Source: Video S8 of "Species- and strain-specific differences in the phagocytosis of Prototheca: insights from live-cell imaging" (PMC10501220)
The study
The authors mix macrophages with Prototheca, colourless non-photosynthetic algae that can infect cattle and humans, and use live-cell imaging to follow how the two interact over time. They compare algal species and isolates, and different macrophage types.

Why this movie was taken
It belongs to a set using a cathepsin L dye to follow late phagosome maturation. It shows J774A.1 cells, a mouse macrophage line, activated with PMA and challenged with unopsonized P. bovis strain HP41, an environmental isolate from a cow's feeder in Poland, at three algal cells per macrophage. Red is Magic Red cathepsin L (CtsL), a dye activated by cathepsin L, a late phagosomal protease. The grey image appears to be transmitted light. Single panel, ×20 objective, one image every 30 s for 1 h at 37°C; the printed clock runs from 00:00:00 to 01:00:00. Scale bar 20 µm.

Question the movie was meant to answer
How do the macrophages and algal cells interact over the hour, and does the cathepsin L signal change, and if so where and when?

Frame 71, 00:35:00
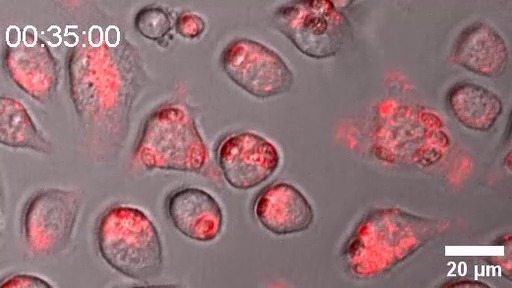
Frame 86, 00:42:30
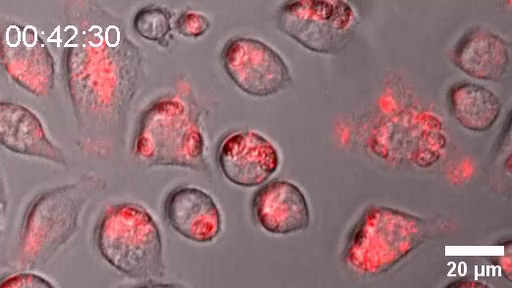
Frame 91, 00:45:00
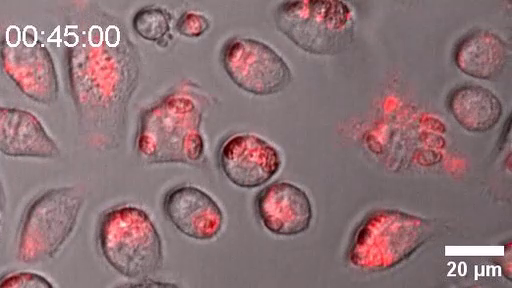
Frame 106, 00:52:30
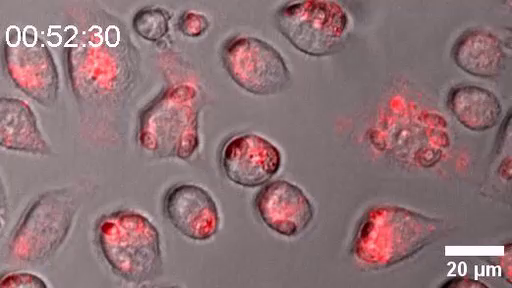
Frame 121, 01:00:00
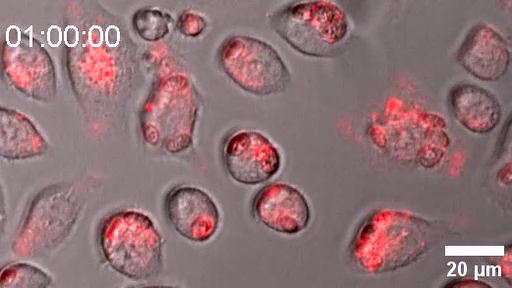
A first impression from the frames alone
An alga-laden macrophage extends a process to a dead neighbour and appears to remove only a small bleb. Seen: the squarish macrophage, already holding three algae, sends cathepsin L-containing cytoplasm toward the remnants and reaches the small bleb by about frame 113. The bleb is gone from beneath the sphere by about frame 115, and small bodies lie alongside the process soon after. The alga-sized cathepsin L-positive remnant is not moved. Inference: this may be an efferocytosis attempt guided by find-me or eat-me signals, and loaded macrophages may still scavenge. Passive detachment of the bleb is possible. If it became common, such scavenging could pass algae between macrophages.

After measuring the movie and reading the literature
Alga-filled macrophage tugs at a dead neighbour
In one event, a macrophage that had already swallowed three algae reached out to a neighbour that had died half an hour earlier and tugged its remains by about 1.4 µm; one small bleb disappeared from the corpse, the alga-sized fragment stayed put, and whether the bleb was eaten cannot be told.

Limits first: this is one event. The bleb could not be followed through frames 110-117 in either direction, its engulfment is not seen, and guidance by signals from the corpse cannot be tested without labels.

About twenty minutes into the movie a small round macrophage that had swallowed an alga shrinks and breaks into a grey sphere with small blebs and a cathepsin L-positive body the size of an alga. They then lie almost still for half an hour. Below them a squarish macrophage already holds three algae.

From about frame 91 this cell pushes a thin, cathepsin-containing lamella upwards, about 12 µm in 9 min, bending towards the bleb under the sphere. It arrives at about frame 105, earlier than the first reader thought. At that frame the corpse begins to jerk: its mean step rises from 0.15 to 1.03 px, while the remnant 14 µm away stays at 0.15 px. The sphere is then displaced about 4 px (1.4 µm) towards the macrophage, peaking at frame 116, and returns by frame 121, with two reference frames agreeing. Before contact 0 of 55 frames were more than 2 px from rest; afterwards 6 of 17 were. The bleb is gone by frames 116-117, and dark-rimmed bodies appear on the flank of the process. They may be the bleb or ruffles.

So the observation holds, and a mechanical tug is added to it. Tugging makes passive loss of the bleb less likely, and drift is excluded. Guidance stays open: the longest extension is towards the corpse, but the same cell sent earlier processes elsewhere and was itself shifting upwards, and a closer flat neighbour was not seen to touch the corpse. The algal remnant was not moved, but the process never reached it, so neither avoidance nor transfer of algae is supported.

None of five other movies gave a comparable case. The one dying macrophage found, in S1, was left alone for the eight minutes remaining.

In the passages read and the figures that plot this experiment (Fig. 3F, and Fig. S2, which rendered incompletely), the paper does not report it. The behaviour is of a known kind. Drosophila macrophages extend processes that grasp debris and draw it back (PMC7262594), and macrophages that have taken up bacteria still clear apoptotic cells (PMC7841155). What is left as new is a single measured example with Prototheca, of modest interest. Longer imaging with annexin V and a membrane label on the corpse would settle the rest.

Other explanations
(1) Random protrusion or migration that happened to meet the corpse, with non-specific adhesion: about 50% for the GUIDANCE part. For: the same cell sent earlier processes up-right, lower left and lower right where no corpse lay. A direction census found the longest and most sustained extension towards the corpse (30.8 µm from cell centroid, f103-121), but also a lower-right episode (f56-64), an episode in several sectors at f81-84 (partly mask noise) and a trailing one at f116-121. The cell's red centroid also shifts upwards from y=141 (f60) to 104 (f121), so general movement contributes (the mask includes the process). A flat neighbour closer to the sphere was not seen to touch it. Against: the process bends towards the bleb.
(2) Passive detachment of the bleb: about 10%. Against: stable for about 25 min, lost only after contact, sphere pulled at the same time.
(3) Drift, focus or display artefact: under 3%. Nearby remnant still; at most 0.5% red saturation in the process.
(4) Corpse moving by itself: about 7%. Against: 0 of 55 earlier frames displaced.
(5) Flank bodies are ruffles or another object, and the bleb was hidden, ruptured or taken up: about 45%; not excluded.
(6) Transfer of algae between macrophages: not seen (0 of 1).

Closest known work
Nearest: PMC7262594 (opened, keyword passages): wild-type Drosophila macrophages clearing apoptotic debris occasionally stay still and extend filopods to 'grasp and draw material back into the cell'. Same act; here a mouse line, a broad lamella, an alga-loaded cell, and drawing in is not shown.
PMC7841155 (opened, passages): macrophages take up P. aeruginosa and apoptotic J774 cells, and efferocytosis rises after bacterial uptake. This already covers 'loaded macrophages still scavenge'; no pull is described in the passages read.
PMC1988836 (opened, passages): Cryptococcus transfer between live macrophages; no transfer here.
PMC3019512 and PMC6571464 (abstracts only): infected remnants or dead macrophages eaten by others.
PMC12153285 and PMC13268994 (opened, keyword passages): Prototheca with macrophages; no corpse handling found there.
Left as new: one example with Prototheca, with the size and time course of the tug.

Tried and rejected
Bleb tracking failed forwards after about f109 and flank-body tracking failed backwards before f118. The first bleb template box was misplaced and redone. A flat neighbour and two live cells were poor position controls because they move. The polar reach map and the sector census are affected by neighbouring cells and by a moving centroid. Active avoidance of the algal remnant was dropped: the process did not reach it. Literature search not exhaustive.

